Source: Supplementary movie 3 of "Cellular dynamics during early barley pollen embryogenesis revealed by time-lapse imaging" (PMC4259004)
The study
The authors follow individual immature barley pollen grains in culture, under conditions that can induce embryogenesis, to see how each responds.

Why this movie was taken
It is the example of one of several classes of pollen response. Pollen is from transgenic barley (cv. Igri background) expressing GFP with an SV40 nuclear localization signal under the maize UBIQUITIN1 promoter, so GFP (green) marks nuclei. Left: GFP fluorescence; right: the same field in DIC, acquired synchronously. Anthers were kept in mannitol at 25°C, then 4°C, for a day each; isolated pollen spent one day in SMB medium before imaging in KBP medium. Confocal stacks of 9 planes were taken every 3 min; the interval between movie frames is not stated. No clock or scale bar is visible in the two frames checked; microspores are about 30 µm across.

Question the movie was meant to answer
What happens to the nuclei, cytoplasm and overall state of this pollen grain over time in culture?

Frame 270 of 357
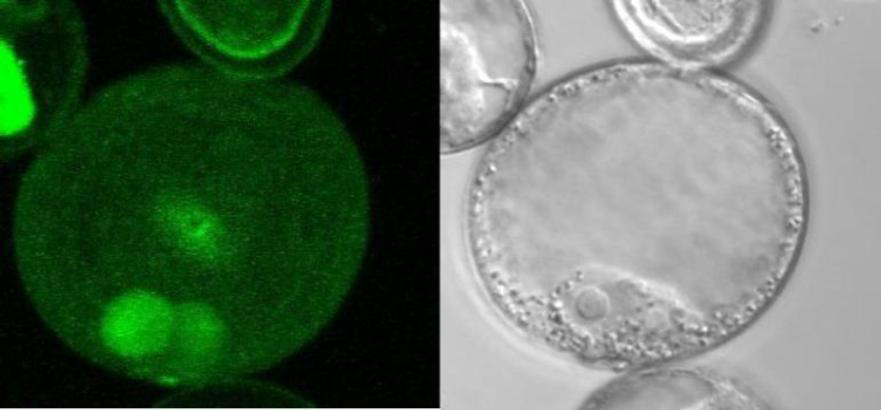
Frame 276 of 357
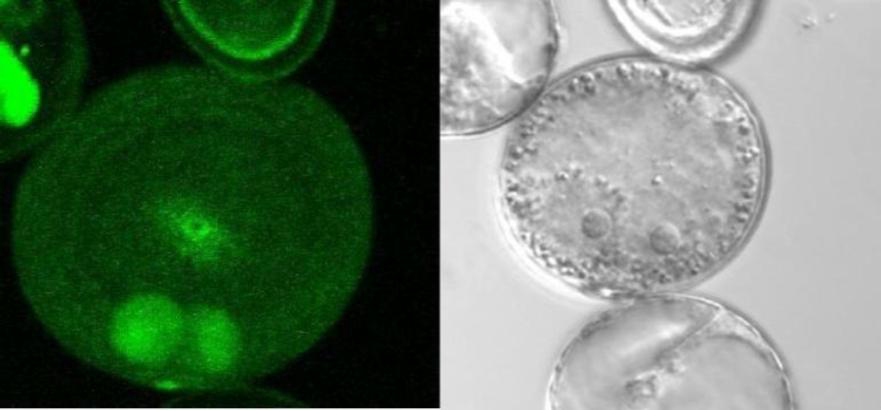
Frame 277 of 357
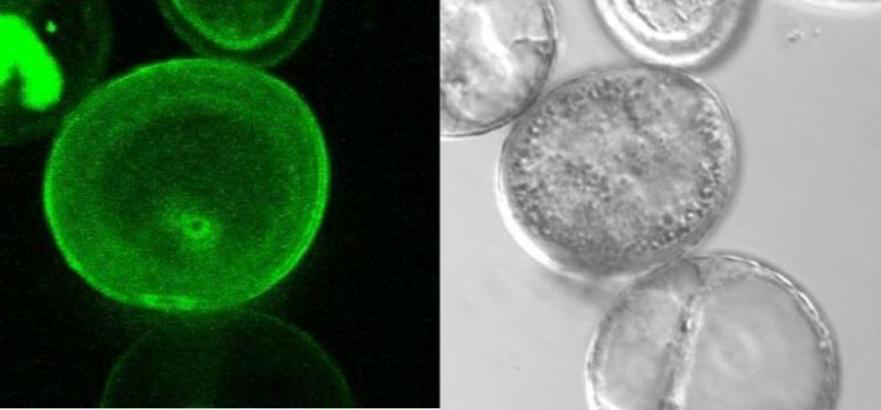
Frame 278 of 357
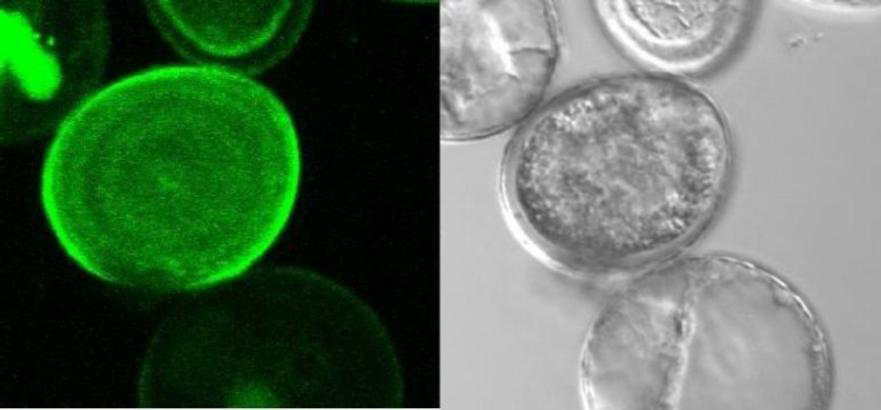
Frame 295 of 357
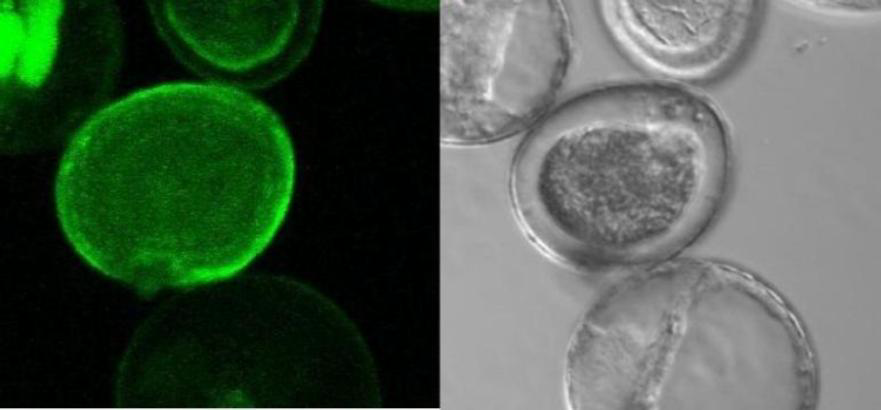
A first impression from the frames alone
Pore signal, bleached since about frame 56, returns as a thin bright streak before the grain ruptures. Seen: a small, sharp streak lies at the pore in frames 265, 270, 275 and 276, before the DIC collapse. At frames 204-229 there was no such streak. At frame 277 the pore region is bright, with haze outside it. Inference: the pore may be changing before rupture. Its plug could be displaced, GFP-bearing cytoplasm could be squeezed into a loosening pore, or new fluorescent wall material could be laid down there. If real, this is a local warning of where and when the wall will fail. The notes do not describe it. A tilting or refocused pore rim, or a generally brighter image, could also produce it.

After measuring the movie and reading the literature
Pollen pore lights up before one grain bursts
In the one barley pollen grain where both the pore and the collapse could be seen, a small bright spot grew in the middle of the pore over the last 17 movie frames before the grain collapsed; whether it foretells or helps cause the collapse is untested.

The decisive tests could not be run: there are no raw optical planes, no spectral data, and no second bursting grain with its pore in view. What follows rests on one grain (1 of 1).

A cultured barley pollen grain with two free nuclei swells, fills with granules, and collapses abruptly. Its germination pore faces down throughout. The first reader saw a thin green streak at the pore shortly before. It is real.

I fitted the outline in each frame and followed the rim by angle. The pore centre stays at 60-65 grey levels in frames 215-255, then climbs from frame 259 to about 157, while adjacent wall stays at 53-65. The pore-to-wall ratio goes from 1.28 +/- 0.10 to about 3; no other sampled wall angle exceeds 1.32. Global brightening, saturation and repeated frames are excluded.

One correction: the early signal that bleached is brightest as two spots flanking the pore, its ring seen edge-on. The streak lies between them. It is a new signal, not the old one returning.

Swelling accelerates late, from 0.20% to 0.6-0.7% of area per frame, but growth at onset (0.43%) is no higher than just before (0.46%), so the two are not locked together. One flank of the pore also rises, 68 to 85. After collapse a notch and small plug lie at about the streak's angle. Haze is stronger on that side, but a touching grain contaminates it. Failure at the pore is likely, not proven. The lead is 17 frames: 51 min at the stated 3 min, or perhaps 100 min if 6 min per frame, as matching movie 6 to Fig. 5 suggests (inference).

Three survivors were checked. Movie 5's pore centre stays dark while the grain swells, though it is face-on and my sampling favours dark points. Movie 6 shows two faint spots. A grain at the edge of movie 2 has a steady bright pore patch and does not burst, which speaks against brightness alone as a warning. Movie 2's bursting grain hides its pore.

I favour a loosening pore centre that takes up fluorescent contents (40%), but the streak is brighter than cytoplasm, so material or vesicles gathering under the operculum (30%) is close. Focus, tilt or z-respacing (25%) stays open because stack spacing was changed during expansion. Cause is untested.

The source text reports only shrinkage and GFP loss; Supplementary Fig. 2's image was not seen. The nearest paper opened, PMC4404733, shows vesicle signal before germination, not before collapse. A sound single-grain observation of modest interest.

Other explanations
1. Material or vesicles gather under the operculum (Zwischenkoerper-like deposition or germination-like activity), about 30%. FOR: gradual, lens-shaped, brighter than cytoplasm, binucleate starchy grain; in rice the Zwischenkoerper forms at the binucleate stage. AGAINST: green emission unexplained; not seen in movies 5 or 6.
2. Tilt, refocus or z-respacing, about 25%. FOR: stack spacing was changed between 1.5 and 4 um during expansion; pores look bright edge-on early in movie 6 and at the edge of movie 2; one flank rises too. AGAINST: gradual over 17 frames, stable angle, centre rises far more than flanks. Cannot be closed without raw planes.
3. A granule or vesicle lodged at the pore, about 5%. DIC shows granules there; shape and position are stable.
4. General brightening or display gain: rejected, wall and background are flat.

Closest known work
Nearest, PMC4404733 (opened, passages): in Arabidopsis, ARO1-GFP vesicle signal peaks beneath the future germination site in 25 of 30 pollen grains shortly before tube outgrowth. Same: local signal at the exit site before the event. Differs: a vesicle-associated protein in mature germinating pollen. Left as new: a gradual rise in the pore centre of a swelling cultured grass grain carrying nuclear GFP, followed by collapse (1 grain).
PMC11130342 (opened, passages): rice pore anatomy and under-operculum layers; no live rupture.
PMC4658426 (not opened, listing only): callose-rich layer beneath the intine in induced Brassica microspores.
PMC4259004 is the source. That pollen can burst through its aperture is established knowledge.

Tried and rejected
Threshold segmentation merged neighbours, replaced by ellipse fits. One run returned nothing. Automatic ring tracking and size estimates in movie 5 failed; hand-seeded positions were used, but these were then moved to the darkest nearby point, so the low centre/cytoplasm ratios (0.23-0.73 in frames 20-225; 1.16 at frame 10) are biased towards dark. The dark centre is also visible directly. Movie 5's pore is face-on and movie 3's edge-on, so the comparison is not like for like. In movie 6 the pore-region maximum goes 54, 55, 60, 61, 58, 55, 52 over frames 196-364 without a burst: a small rise and fall in a survivor. General brightening, saturation and duplicate frames rejected.

